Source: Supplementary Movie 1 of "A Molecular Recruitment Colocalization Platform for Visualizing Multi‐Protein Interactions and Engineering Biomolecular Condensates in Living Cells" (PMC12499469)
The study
The authors use dCas9 and SunTag to gather chosen proteins at a repeated genomic site (near MUC4) in living human cells, to study protein interactions and condensates.

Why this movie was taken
It is part of using quantum dots as probes of condensate physical properties. Live HEK293T cells carrying SunTag10x-dCas9 were transfected with scFv-sfGFP-NOS1N (first 235 amino acids of NOS1; green, marks the condensate). Streptavidin-coated QD625 quantum dots (red, 561 nm channel) bind biotinylated NOS1N carrying a nuclear localization signal. One panel, both colours merged, a close-up in a single focal plane (wide-field, no z-stack). Stated frame rate 100 ms; the printed clock runs 0 to 10.262 s over 76 frames, about 0.14 s per frame. Playback 20 frames per second. Scale bar 0.5 µm. Whether each red spot is one dot or a cluster is not stated.

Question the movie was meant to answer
How do quantum dots move over about 10 s, and does their position relative to the condensate matter?

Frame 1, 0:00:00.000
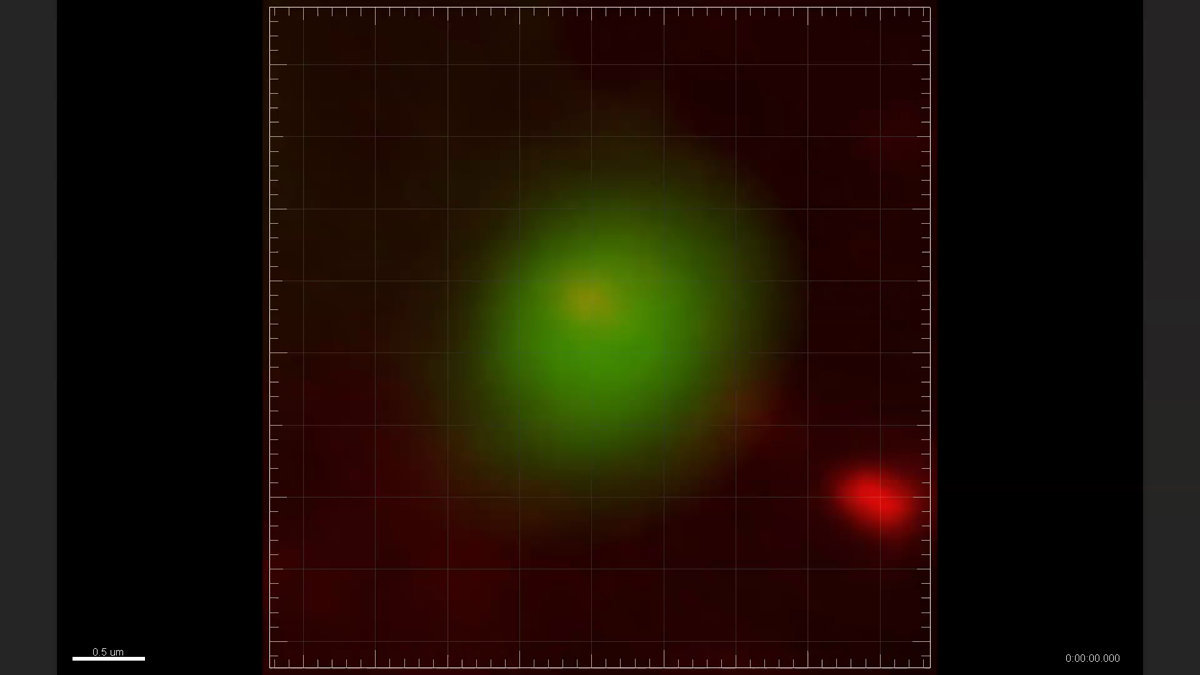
In this HEK293T cell, scFv-sfGFP-NOS1N has gathered into one rounded condensate, roughly 2 µm across, far larger than a genomic locus. dCas9 holds a SunTag array of ten peptides at the repeats near MUC4, and each peptide can bind one scFv, so the locus concentrates NOS1N. Contacts between NOS1N copies probably then recruit many more molecules than the array binds directly, as self-associating HP1α does at MUC4 in a related dCas9-SunTag system (PMC9789998). The round outline fits a body shaped by surface tension, but one still frame cannot show that it is liquid.

The quantum dots test this material. Streptavidin couples them to biotinylated NOS1N, so they should be able to join the same NOS1N contacts, while the nuclear localization signal favours nuclear entry. A dot held in a dense network should move less than one free in nucleoplasm, where chromatin also restricts particles this large.

At time zero, the brightest quantum-dot signal lies outside the condensate, a little over 1 µm from its edge. A weaker one overlaps the condensate about 0.25 µm off-centre, with a dimmer companion beside it. Very faint signals sit at the condensate margin and farther away. The overlapping dots may be embedded, or may lie above or below, since wide-field imaging cannot separate depths. No nuclear marker confirms that the outer ones lie in nucleoplasm. Brightness cannot count dots either, because focus and clustering both alter it. Mobility is still unknown.

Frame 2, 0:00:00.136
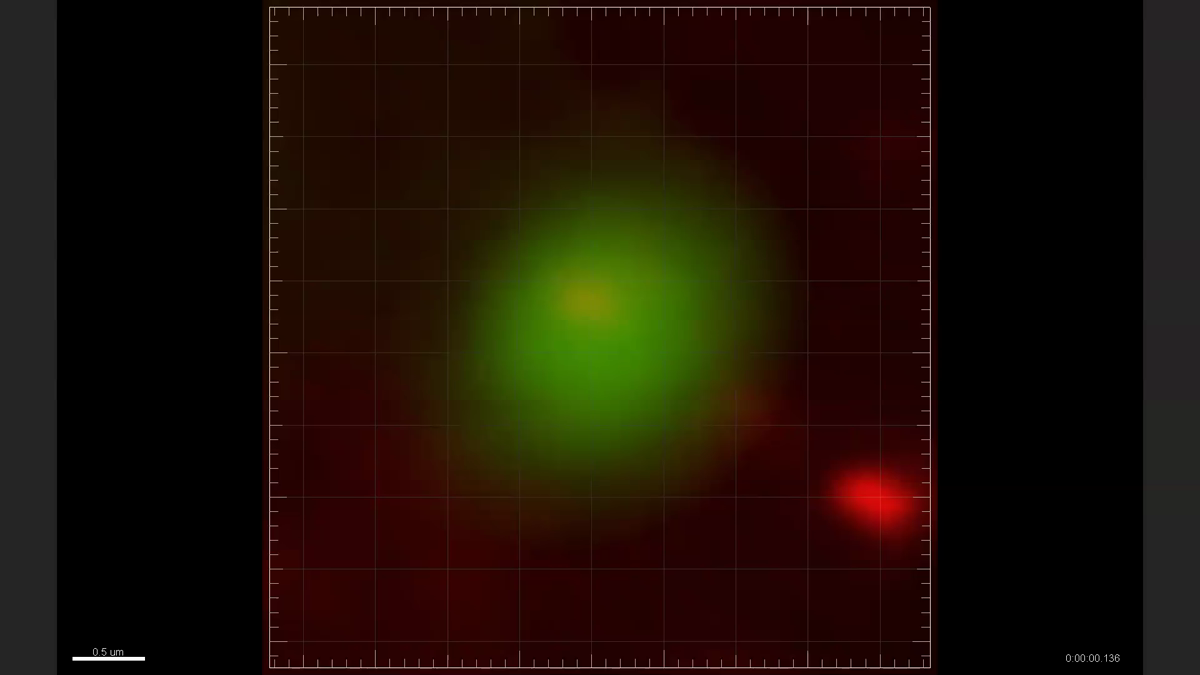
Over this first 0.14 s, none of the quantum dots moves freely, not even those outside the condensate. The overlapping and bright outer signals each shift by only about 10 nm in roughly the same direction, and the NOS1N condensate moves a similar distance with them. A shared step that small is more likely movement of the nucleus or stage, or localization error, than separate diffusion. A 20 nm particle diffusing freely in water would travel micrometres in this time, and even one slowed a hundredfold would move a few hundred nanometres.

Something therefore probably holds both dots. NOS1N contacts could hold the overlapping dot, if it is truly embedded. The outer one may be bound to chromatin, caught in a small aggregate, or enclosed in a vesicle, the fate of most quantum dots delivered by chemical carriers in other work (PMC5940692).

The faint distant signal moves farther, by about 70 nm, although it is dim. One step cannot yet show whether the condensate restricts motion more than its surroundings.

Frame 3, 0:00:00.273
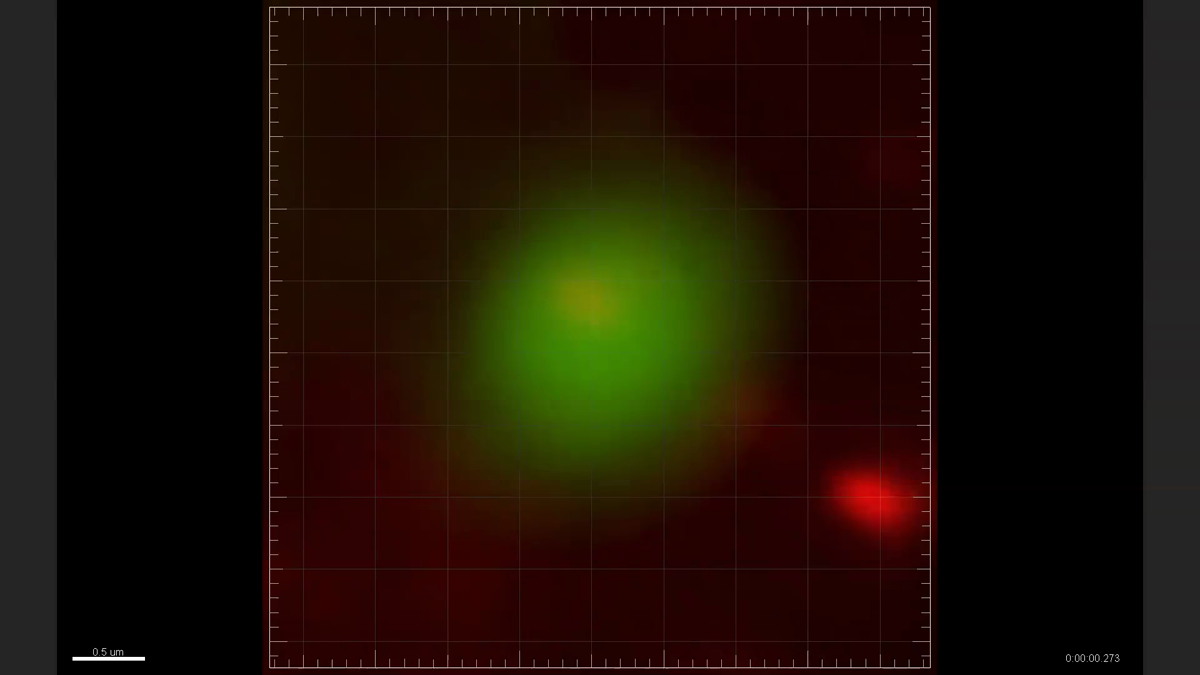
The two brighter quantum-dot signals remain confined, with no visible change in the NOS1N condensate. The overlapping signal hardly moves, and the outer one shifts by only about 15 nm, which is close to localization error. The small shared step of the previous interval does not clearly continue, so it gives little evidence for steady drift. The faint signal at the condensate margin stays in place without entering or leaving.

The outer signal keeps its elongated shape and orientation. Several dots held together in a small aggregate could produce this more readily than random motion during the exposure. The overlapping signal is stretched in a similar direction, however, so optical distortion is an alternative.

The faint distant signal behaves differently: it moves again, by about 100 nm, and now lies about 140 nm from where it began. It is too dim for three positions to prove that it is one mobile dot, but this is much more than the brighter signals show.

Confinement over about 0.27 s fits binding or trapping of the two brighter signals. It does not yet separate the condensate's resistance from that of its surroundings, because slow movement of a few tens of nanometres would still be hidden.

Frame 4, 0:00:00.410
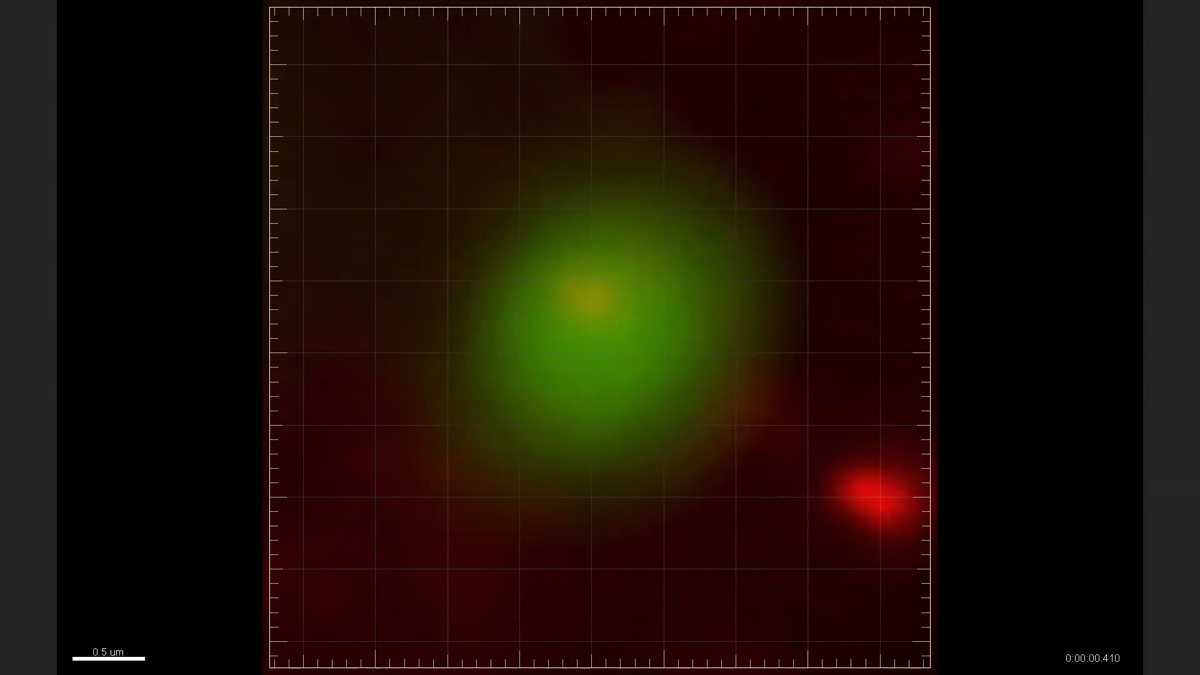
The two brighter quantum-dot signals stay confined for a third step. The overlapping and outer signals each shift by about 20-25 nm in the same direction, while the NOS1N condensate moves about 10 nm with them and keeps its outline. Such a small shared step again suggests slight movement of the nucleus or stage more than independent diffusion. One possibility is that the condensate and its surroundings jiggle together as chromatin moves, but that is a guess.

The overlapping signal stays elongated, about a third longer than wide once its dim companion is set aside, and the outer one is stretched along a similar axis. Two separate sites sharing one form keeps optical distortion open, so elongation alone is weak evidence that the outer signal is an aggregate. The faint signal at the condensate margin holds its place.

The faint distant signal shifts by only about 40 nm in this step.

After 0.41 s, neither of the brighter dots has escaped its site, so the data still cannot show whether the condensate holds dots more tightly than its surroundings.

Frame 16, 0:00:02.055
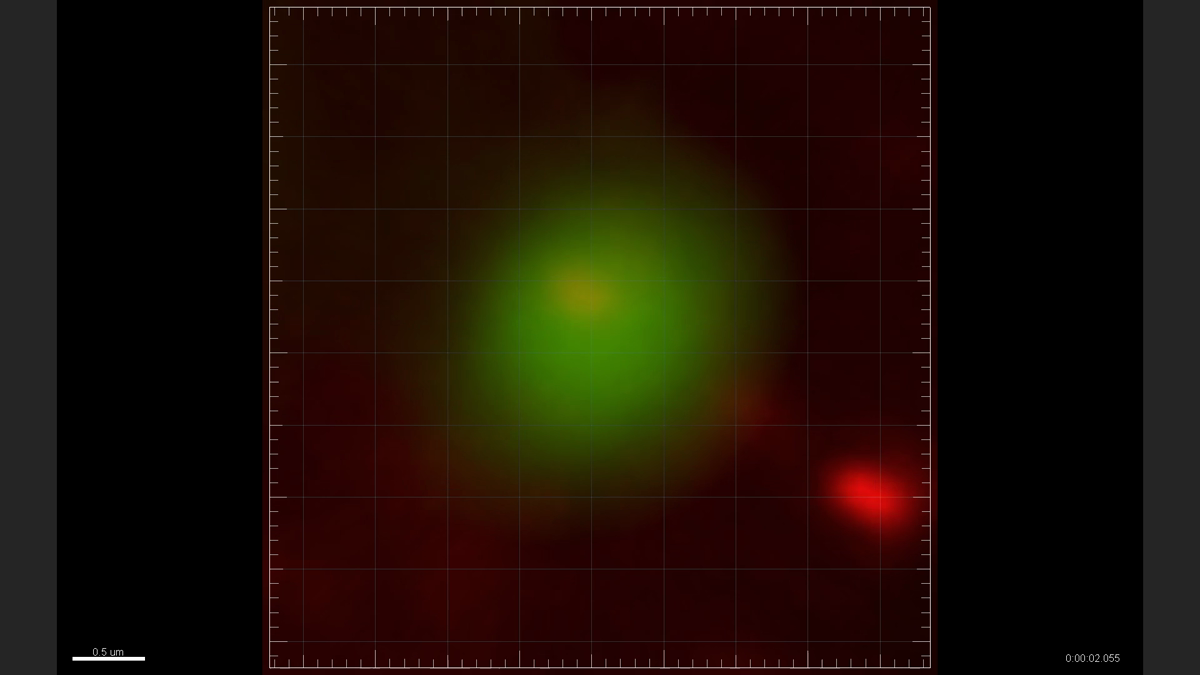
The two brighter quantum-dot signals remain held near their starting sites as the elapsed time reaches 2 s, which points more strongly to confinement than to slow diffusion. The overlapping signal lies about 50 nm from its 0.41 s position and the outer one about 40 nm, but the NOS1N condensate has moved about 40 nm the same way. Relative to the condensate, each dot has shifted by only about 15-20 nm, and their roughly 2.4 µm separation changes by a similar amount. Most of the displacement is therefore shared movement of the nucleus, cell or stage.

NOS1N contacts could restrain the inner dot, but something outside restrains its bright neighbour just as well, so position relative to the condensate makes no visible difference between these two. The outer signal's steady orientation fits an aggregate that is not tumbling, although the similar stretch of the inner signal still allows optical distortion. The marginal signal persists without a clear entry or exit.

The faint distant signal has meanwhile wandered by as much as 0.2 µm and returned close to its 0.41 s position, so it may be a more loosely caged dot. The condensate's fluorescence is about 5% below its starting level, probably early photobleaching.

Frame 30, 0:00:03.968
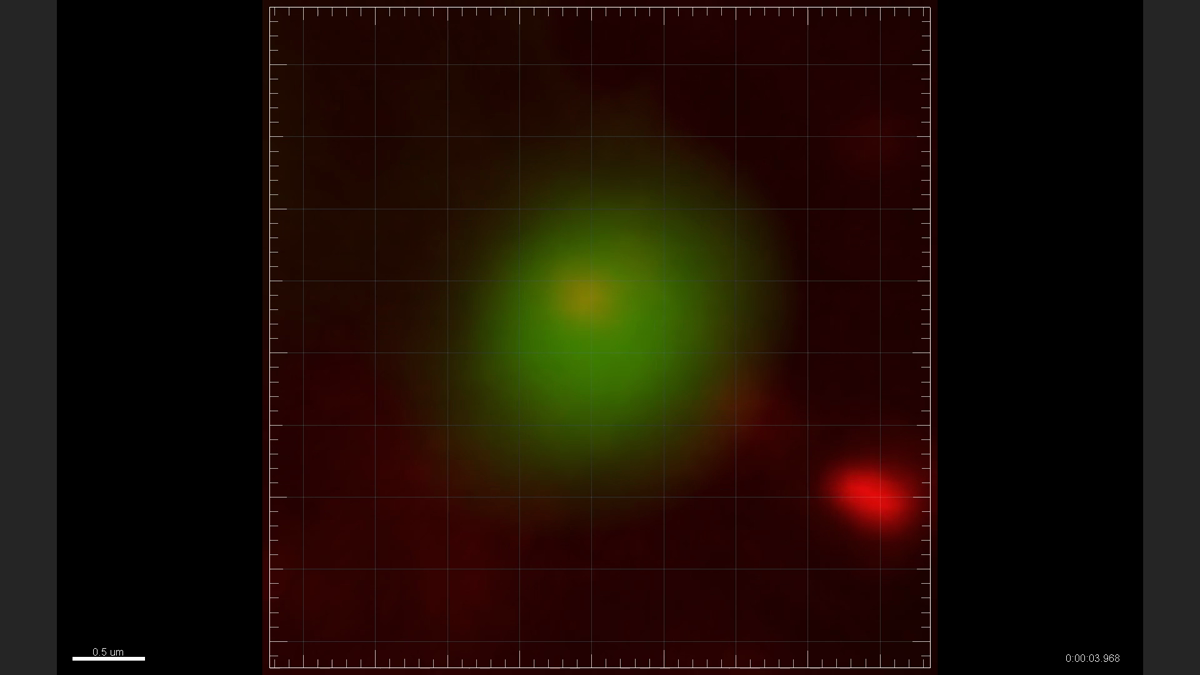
The two brighter quantum-dot signals remain trapped as the clock nears 4 s, and another 1.9 s has not let either wander. The overlapping signal sits about 20 nm from its 2 s position and the outer one about 10 nm, while the NOS1N condensate moves about 15 nm with them. If these steps were free diffusion, the coefficient would be roughly 10⁻⁴ µm²/s or lower, several hundred thousand times below the 50 µm²/s or so measured for GFP in mammalian nuclei (PMC2660426), so tethering or caging explains them better.

The outer dot's stillness is informative, but it does not exclude chromatin. Loci on human chromosome 19 diffuse at about 0.003-0.004 µm²/s (PMC10022681), enough to move on the order of 100 nm in this interval. The condensate, presumably anchored to chromatin near MUC4, is also much stiller than that, so chromatin here may move unusually little. A large aggregate, a vesicle, or sticking to the cell surface or glass would also hold the outer dot firmly.

Both brighter signals keep their elongated shapes. The condensate keeps its form but is now about 10% dimmer than at the start, which photobleaching would explain. The faint distant signal lies about 0.16 µm from its 2 s position, so not every dot outside the condensate is held equally tightly.

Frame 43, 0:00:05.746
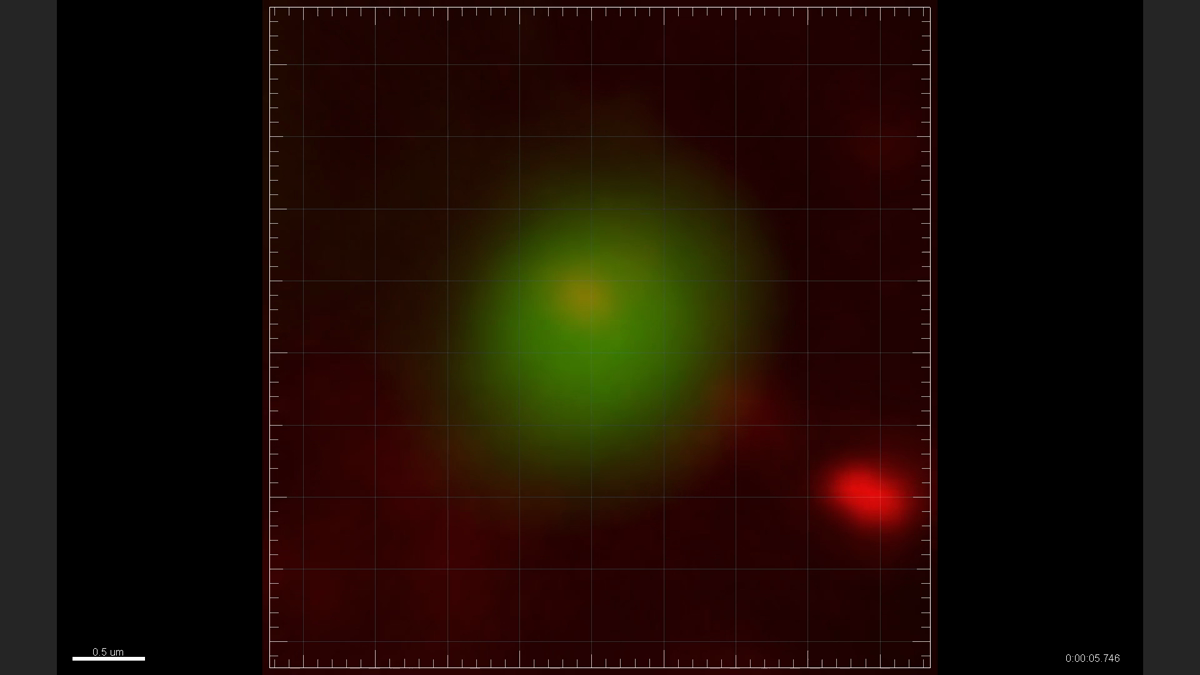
The two brighter quantum-dot signals stay caged through 5.7 s, with no gradual escape from either site. The overlapping signal lies within about 10 nm of its 4 s position and the outer one within about 30 nm, no more than the jitter between neighbouring frames, which the NOS1N condensate shares. The condensate keeps its rounded form, with no fusion. Its fluorescence has fallen about 12% since the start, and its visible outline contracts very slightly as the dim rim fades; photobleaching explains both better than loss of protein.

The outer dot and the condensate hold their distance to within a few tens of nanometres. Both could therefore sit in the same stiff surroundings, chromatin included, although a 2 µm body would itself damp local motion.

Single quantum dots often blink off, yet neither brighter signal has gone dark in any frame so far, and their brightness varies by only about 10%. That fits several dots per spot, although a single dot can also stay on for several seconds. The faint distant signal continues to shift by roughly 0.1 µm around one neighbourhood. Firm trapping of the two brighter signals, on and off the condensate, still leaves the condensate's own resistance unmeasured.

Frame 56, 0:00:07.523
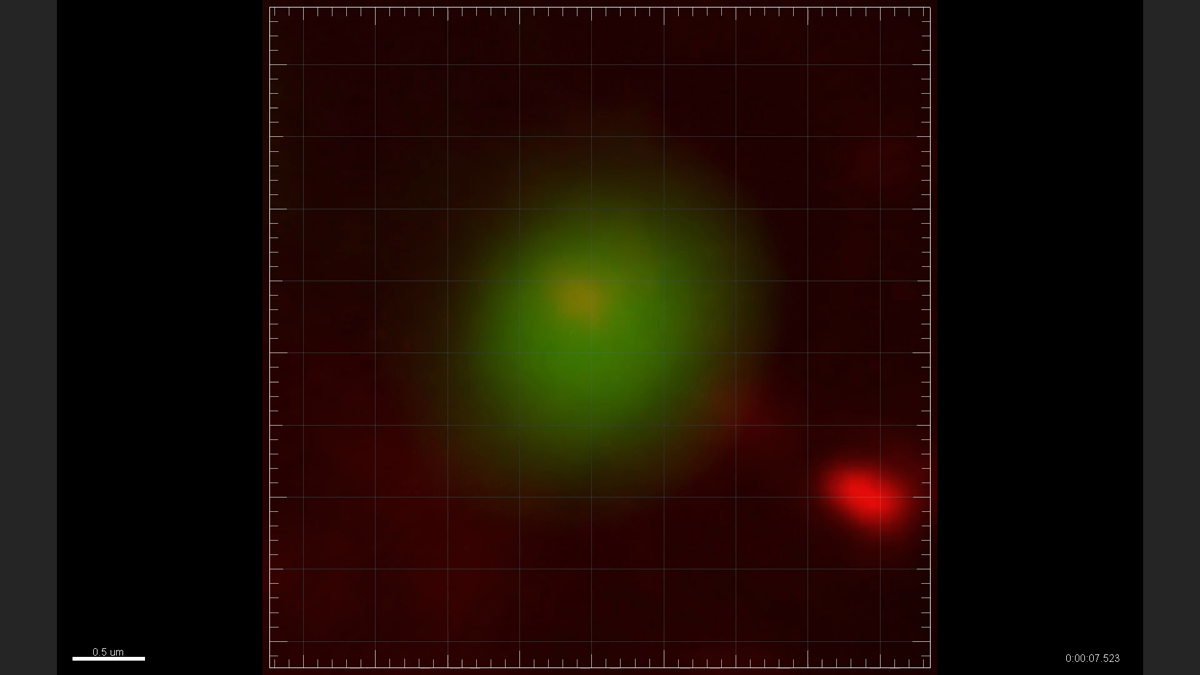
The two brighter quantum-dot signals remain held through 7.5 s, with no escape or exchange between the NOS1N condensate and its surroundings. The overlapping and outer signals each lie about 15-20 nm from their 5.7 s positions, displaced in the same direction as the condensate, so shared movement or localization error explains this as well as local motion does. The condensate keeps its rounded form and has lost about 15% of its initial fluorescence, still in the gradual manner of photobleaching.

Holding the inner dot need not mean the condensate is solid. A streptavidin-coated dot can bind several biotinylated NOS1N copies. If it is embedded, many brief contacts could together hold it while individual NOS1N molecules still exchange, although that exchange is not visible here. A dense mesh caging the dot would look the same.

The outer signal's total brightness fluctuates by about 10% without going dark, which could be partial blinking or fluctuating illumination or focus. The faint distant signal lies about 0.1 µm from its 5.7 s position, still in the same neighbourhood.

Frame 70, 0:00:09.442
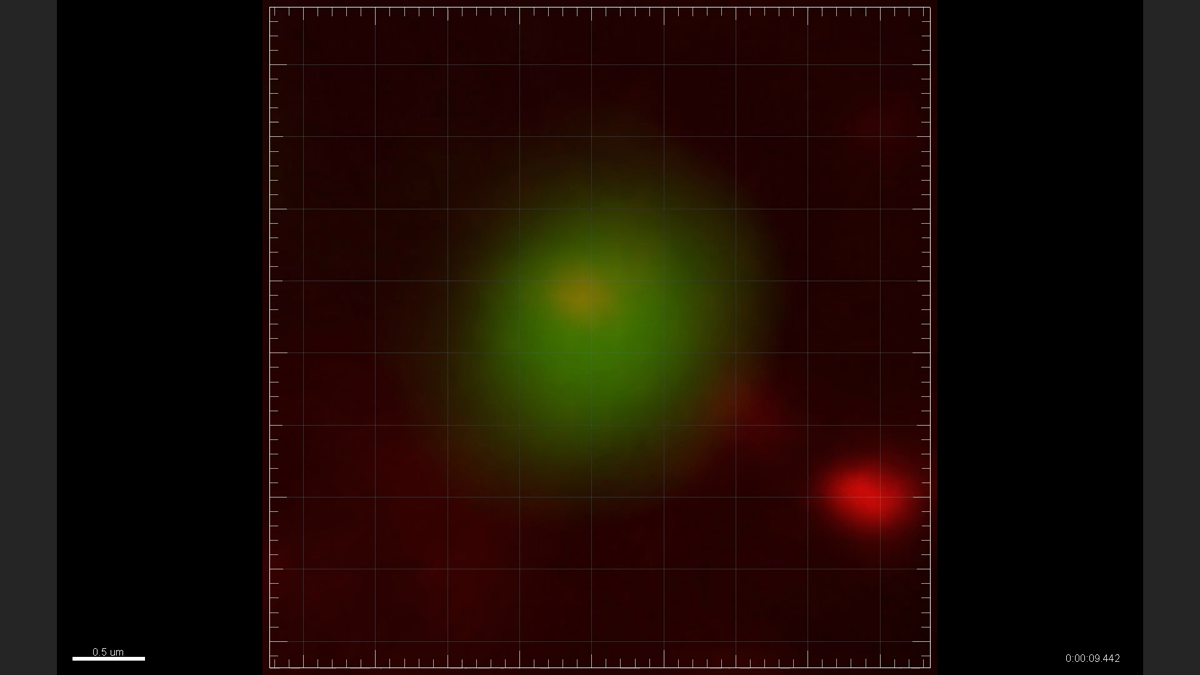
The two brighter quantum-dot signals remain trapped at 9.4 s, each within about 5-20 nm of its 7.5 s position, and the NOS1N condensate keeps its form while fading to just over 80% of its initial fluorescence. Nearly ten seconds of stillness fits lasting tethers or cages, but the inner hold still cannot be assigned to the condensate's material.

The outer signal itself changes. Since about 8.6 s it has become roughly 10% broader across its short axis and less tilted, and its peak has dimmed, while its centre has moved about 15 nm toward the condensate. Its total light is unchanged, so one of several dots switching off is an unlikely cause. The inner signal does not broaden, so a change of focus across the whole field is unlikely too. The outer aggregate has probably turned, loosened or shifted slightly in depth, which suggests that it is held but not completely rigid.

The faint distant signal lies about 0.2 µm from its 7.5 s position. It has stepped back and forth in this way since the recording began, so the surroundings do not trap every dot equally. It is probably one out-of-focus, loosely caged dot, although separate flickering dots could give a similar impression.

